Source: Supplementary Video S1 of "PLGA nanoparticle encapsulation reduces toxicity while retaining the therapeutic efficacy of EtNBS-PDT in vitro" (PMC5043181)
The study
The authors load the light-activated drug (photosensitizer) EtNBS into PLGA polymer nanoparticles and test its uptake, toxicity and light-triggered killing in human ovarian cancer cells (OVCAR5), in normal and low oxygen.

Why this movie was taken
It follows the drug's fluorescence in living OVCAR5 monolayer cells given PLGA-EtNBS nanoparticles (drug physically encapsulated) and kept under continuous illumination. The only signal is EtNBS's own fluorescence (excited at 635 nm, emission centred near 670 nm), apparently shown in a dark-red to yellow to white intensity scale; there is no other marker. EtNBS molecules packed closely together partly quench each other, so intensity need not reflect amount alone. The same scanned laser (1.4 mW) both images and photoexcites the drug. Single-panel confocal view, 60x objective, about 212 µm across; 63 frames, 3.3 s each, about 3.5 min in total. No clock is printed. Scale bar 20 µm. The dose used here is not stated.

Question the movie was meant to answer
What happens to the intensity and the distribution within cells of EtNBS fluorescence during continuous 635 nm scanning?

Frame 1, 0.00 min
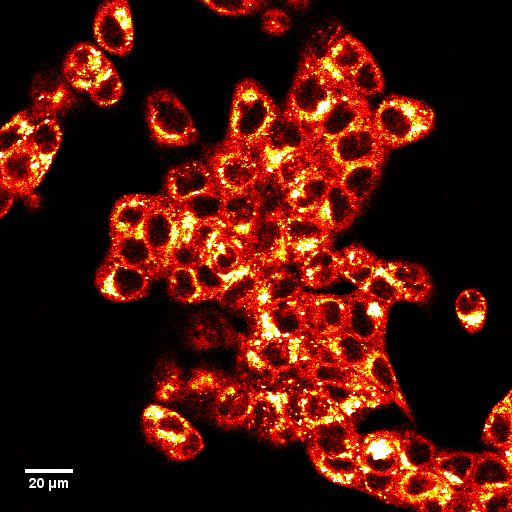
These OVCAR5 ovarian cancer cells grow in cohesive epithelial islands, with a few single cells and pairs beside them, and have already taken up EtNBS delivered in PLGA nanoparticles. EtNBS is a lipophilic cationic dye. In other work it collects in acidic lysosomes and endosomes and on internal membranes, and light drives it to make singlet oxygen and radicals that damage whatever lies nearby. Particles would normally enter by endocytosis, though encapsulated drug can also leak out and cross membranes by itself.

At the start, drug fluorescence fills the cytoplasm of nearly every cell and largely spares the nuclei, which stand out as dark ovals. Within the cytoplasm it is uneven: bright grains and dense patches crowd beside or around the nucleus, where late endosomes and lysosomes usually gather, over a dimmer haze that probably reflects drug on other membranes. Without an organelle marker these identities remain guesses, and particle-bound and released drug look alike. Brightness also varies between cells, through uptake, focal height or self-quenching in tightly packed stores.

The cells look intact, with clear outlines and excluded nuclei. The scanning laser now tests whether photodamage makes these stores release drug, which could brighten by dequenching and spread, or whether the dye simply bleaches in place.

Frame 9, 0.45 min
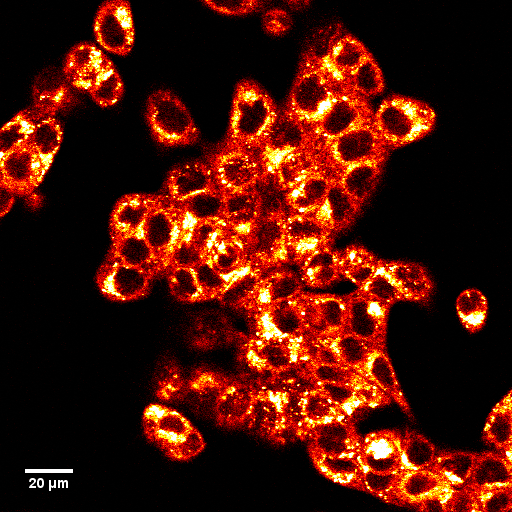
Over the first 27 seconds of scanning, the OVCAR5 cells keep their EtNBS essentially where it was, but its fluorescence already creeps up. The same perinuclear patches and grains stay bright and the nuclei remain dark, while signal across the cells rises steadily by about 3%, so there is no wholesale release from the stores and no net bleaching. Individual grains shift slightly among neighbours, which could be ordinary vesicle movement or a small change in focus.

The cells also keep their outlines and contacts, with no blebbing or swelling. Photochemistry has presumably begun with the first scans, but any damage to the storing membranes is probably still too slight to let much drug escape. The small rise could be a first trace of leakage or of packed drug loosening inside its stores, partly offset by bleaching. The brightest stores sit at the top of the display scale, so modest gains or losses there would be hidden; the haze and nuclei are the more sensitive places to watch.

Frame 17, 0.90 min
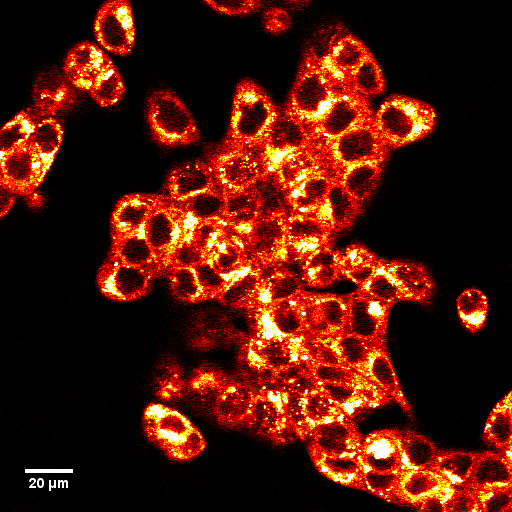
The OVCAR5 cells still hold most of their EtNBS in the same stores after nearly a minute, but their fluorescence is now clearly rising. Signal across the cells stands about 11% above the start and climbs a little faster with each scan, with no cell flashing or suddenly filling. Perinuclear patches and separate grains persist, so the stores have not emptied wholesale. The cells do not keep step: the elongated pair beside the lower island leads, already about a third brighter than at the start. Nuclear profiles also lighten slightly from their very dark beginning.

This gradual, accelerating rise fits a little drug leaking from light-damaged vesicles, becoming less quenched and binding other membranes, or loosening inside stores that are still closed. Focal drift is a poor explanation for a gain in nearly every cell, though it could help to lighten nuclei. Cell borders, contacts and gaps are unchanged, with no blebbing, so any photodamage so far has not visibly altered cell shape. A continued rise in the haze as grains lose contrast would favour release.

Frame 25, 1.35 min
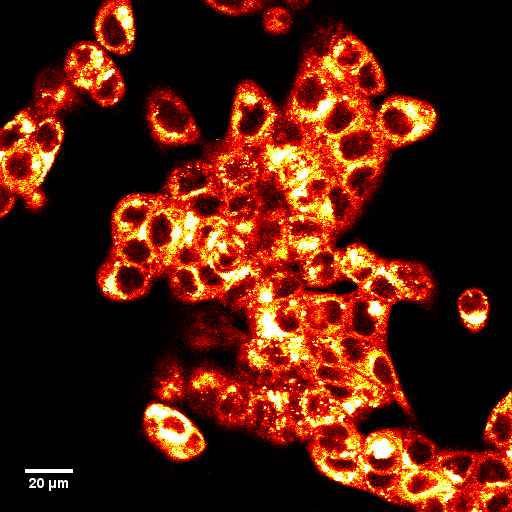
The OVCAR5 cells now redistribute EtNBS within their cytoplasm and brighten despite continued light exposure. The change builds gradually and differs between cells. In the elongated pair beside the lower island, separate patches merge into an almost continuous bright cytoplasm around the nuclei. In the main island, several perinuclear stores broaden and some grains blur into brighter surroundings, most obviously in a block of cells near its centre, while other cells still keep distinct grains.

Net brightening means bleaching is not dominating. New uptake would probably be too slow, so the likelier cause is light-damaged vesicles leaking drug that is less quenched once it spreads onto other membranes. Brightening without release, as packed drug loosens inside its stores, could contribute. Cell outlines and most nuclear profiles hold steady, so focal drift alone is a weaker explanation than before.

Nuclei are still much darker than cytoplasm, but their signal has risen by about half since the start. A little drug may be entering them, or light from the brightening cytoplasm above and below may be spilling in. No blebbing or swelling is visible.

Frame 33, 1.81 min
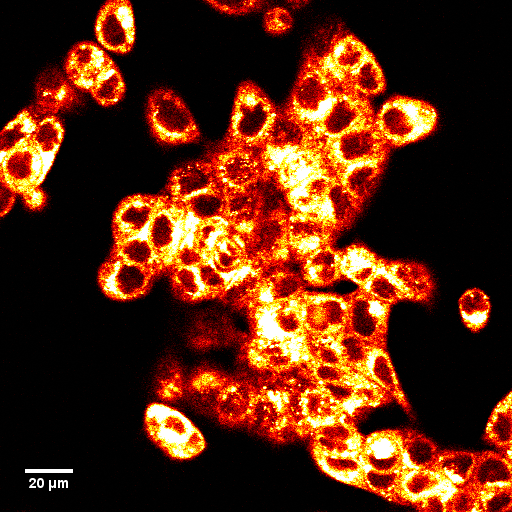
The OVCAR5 cells are brightening further, and the rise is now widespread and near its fastest, supporting drug release over bleaching. It builds smoothly, scan after scan, with no sudden emptying of any one cell. In the main island and the elongated pair, cytoplasm between the former patches and out to the cell borders glows more strongly. Cells along the lower island's edge still keep separate grains, and the pointed cell on the main island's upper border has gained little, so the response remains uneven, perhaps reflecting vesicle damage, local oxygen or height in the focal plane.

The likely process is progressive leakage from photodamaged endosomes and lysosomes, with drug dequenching as it spreads onto other membranes. In liver cancer cells, light likewise released EtNBS from lysosomes, and it relocated to mitochondria [PMC9965410]. Some apparent merging of patches comes from saturation at the top of the scale.

Nuclear profiles have roughly doubled in signal but remain clearly darker than cytoplasm; entering drug or light from cytoplasm above and below could explain this. Outlines and contacts mostly hold. One small rounded lobe on the cluster beyond the main island, faint from the start, has become bright and sharply seen. It could be a bleb filling with drug or a cell part coming into focus.

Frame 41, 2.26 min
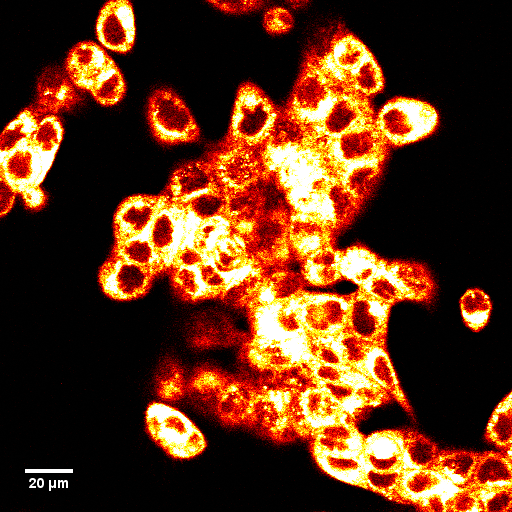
The OVCAR5 cells keep gaining EtNBS fluorescence as its grainy pattern smooths out, so drug is probably still leaving photodamaged endosomes and lysosomes and becoming less quenched on other membranes. In the upper main island and the centre of the lower one, the cytoplasm between former stores is now nearly as bright as the stores themselves. Along the lower island's edge, grains that had stayed separate also soften into a brighter surround.

The gain does not simply follow drug load. Where the signal can still be read it rises by about 17% over this interval, and the dim single cell beside the main island gains as much in proportion as its brighter neighbours. That is what one light dose acting on every cell's stores would give, though saturation hides the true gain of the brightest. The elongated pair, first to brighten, has almost stopped rising, even in its parts below the top of the scale. Its stores may be nearly empty, or bleaching may now match dequenching there.

Nuclei stay darker than cytoplasm, but their weak signal has risen by about a third since 1.81 min, through entering drug or out-of-focus light. Outlines and contacts mostly hold; that does not show the cells are undamaged.

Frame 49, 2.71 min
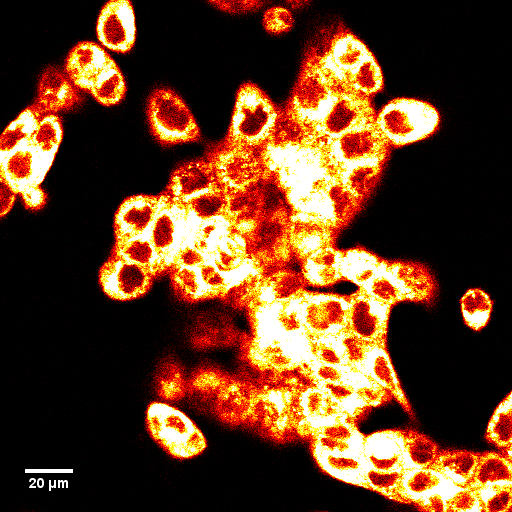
The OVCAR5 cells continue the same slow redistribution of EtNBS, and late starters are now filling. The pointed cell on the main island's upper border, which had gained little before 1.8 min, brightens strongly. Along the lower island's edge, most of the remaining grains have dissolved into a diffuse cytoplasmic glow, as expected if their endosomes and lysosomes are leaking. Grain contrast is about half its starting value there, and the nuclear outlines blur too, so a slight focal shift may contribute. In the main island's upper part, a few cells still keep fine grains around a dim centre, so some stores persist.

Most cytoplasm below the top of the scale still gains, by about 14% over this interval, so dequenching probably still outweighs dye loss in most cells. The elongated pair is the exception: it has passed its peak and begun to fade slightly, the first sign that bleaching or loss of drug may be overtaking dequenching. Saturation hides the state of the brightest cells.

Nuclear profiles gain a further quarter or so yet stay well below the cytoplasm, consistent with most released drug binding cytoplasmic membranes. Some look smaller or more notched, although bright surrounding cytoplasm could encroach on them. Cells mostly hold their outlines and contacts.

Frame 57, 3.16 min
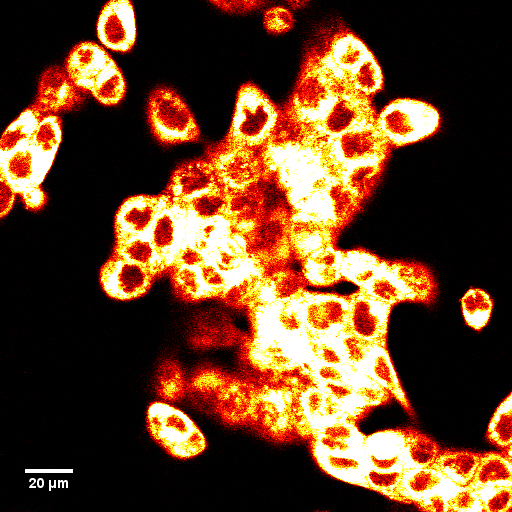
The OVCAR5 cells have largely settled into the redistributed state, with only a small further gain in EtNBS fluorescence. Where the signal is still below the top of the scale, as in the cells along the main island's upper right side, the cytoplasm between nuclei brightens by about 6% and evens out. Relief from quenching therefore probably still matches or exceeds bleaching there. The elongated pair instead goes on fading slowly, so the balance has tipped the other way in the cells that brightened first. The general slowing could mean that most leaky vesicles have already given up their drug, but saturation hides whatever the brightest cells are doing.

A few cells in the upper main island still keep fine grains around a dim centre. Their remaining stores may have taken up less drug or suffered less damage, or they may lie at a different height in the focal plane.

Nuclei stay clearly darker than cytoplasm after more than three minutes of scanning, so the released drug appears to remain mainly on cytoplasmic membranes, although the nuclear signal is still creeping up. Outlines and contacts mostly hold, while fine pointed projections now show at the edge of the small lone cell; this movie cannot show whether the cells will survive.

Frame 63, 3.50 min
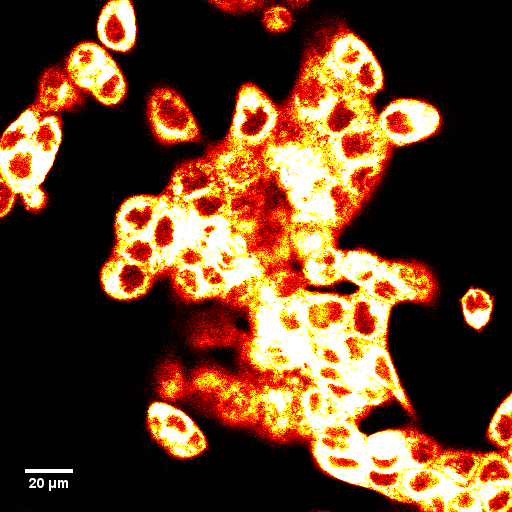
The OVCAR5 cells end the movie close to a plateau, with EtNBS spread through their cytoplasm and readable signal up by only about 2% over the last 20 seconds. The lower main island still gains a little, where bright cytoplasm closes in around the small dark profiles between crowded cells. Most cytoplasm below the top of the display scale holds level, so dequenching and bleaching are roughly balanced there. The elongated pair has fallen about 10% below its peak where it can be read, so bleaching, or loss of drug, has probably overtaken dequenching in it. In saturated cells the balance cannot be read.

Over the whole scan, then, the drug's fluorescence roughly doubled or more and its perinuclear grains gave way to a diffuse cytoplasmic glow. Leakage from photodamaged endosomes and lysosomes, with dequenching, remains the likeliest cause. The movie has no organelle marker or unilluminated cells to prove this.

Nuclei stay darker than cytoplasm though not empty; their signal could be entering drug or out-of-focus light. Most cells keep their outlines and contacts. The lone cell has shifted about 2 µm and carries fine projections, which could be early stress or ordinary movement, so any killing would have to show later.

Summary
These OVCAR5 cells begin with EtNBS in the cytoplasm, in bright grains and perinuclear patches over a dimmer haze, with nuclei excluded. The grains are probably late endosomes and lysosomes, where packed drug is partly quenched; EtNBS is known to concentrate in lysosomes [PMC3158086, PMC9965410]. The scanning laser both images and photoexcites the drug.

The fluorescence rises slowly at first, by about 3% at 0.45 min and 11% at 0.90 min, while the pattern holds. It then accelerates: by 1.35 min patches broaden, near 1.8–2.1 min the rise is fastest, and by 2.71 min most grains have dissolved into a diffuse glow, though some persist. It nears a plateau by 3.50 min at about twice the starting signal, a minimum because saturation hides the brightest cells.

Photodamage probably lets stores leak, and the drug dequenches as it binds other membranes. Bleaching does not dominate in most readable areas, but the elongated pair, first to brighten, peaks near 2.2 min and then fades by about 10%. Nuclear profiles brighten severalfold from a very dark start, yet stay darker than cytoplasm. Most cells keep their outlines and contacts, and cell death is not shown.

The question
EtNBS fluorescence increases during continuous scanning and changes from granular, perinuclear signal to diffuse cytoplasmic signal, with a smaller absolute rise in nuclei. The movie answers this clearly for direction and pattern: compare 0.00 and 0.90 min (small rise, same pattern) with 1.81, 2.71 and 3.50 min. It answers only partly for size, because saturation hides gains or bleaching in the brightest cells and makes neighbouring patches merge. Saturation is not the whole story: the paper's spheroid movie, almost unsaturated, shows the same brightening and loss of grain contrast. The movie does not establish cause. Lysosomal leakage with dequenching fits best, and in liver cancer cells light released EtNBS from lysosomes to mitochondria [PMC9965410]. There is, however, no organelle marker, unilluminated control or lifetime measurement here, and focal drift may contribute to blurring, especially along the lower island's edge.

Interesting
1. The cells brighten with an accelerating course but on different clocks: the elongated pair is half-way by about 1.2 min and is first to fade, while the pointed cell on the main island's upper border is half-way only by about 2.3 min. Drug load does not obviously set the pace. Antioxidants, oxygen or membrane repair might. The timing differences are fairly certain, the cause speculative. Vary laser power and oxygen, add singlet-oxygen quenchers, and see whether onset and fading follow cumulative dose, using a lysosomal dye and unsaturated imaging.

2. Nuclei gain signal, visibly from about 1.35 min. One round profile in the lower island, perhaps a nucleus, starts much brighter than its neighbour and stays brighter, although the neighbour gains more in proportion. Some drug may enter nuclei, or out-of-focus cytoplasm may contribute. The rise is clear, entry uncertain. Z-stacks with a nuclear marker and lifetime imaging would distinguish these.

3. Some nuclear profiles shrink or become more notched, as in the pointed cell on the main island's upper border, whose shallow indentation at 0.00 min deepens from about 1.35 min. Others keep their shape. Swelling organelles could press on the nucleus, it could shrink, or bright perinuclear membranes could overlap it. Confidence is moderate for the shape change, low for cause. Image labelled chromatin and nuclear envelope in three dimensions, with a viability dye afterwards.

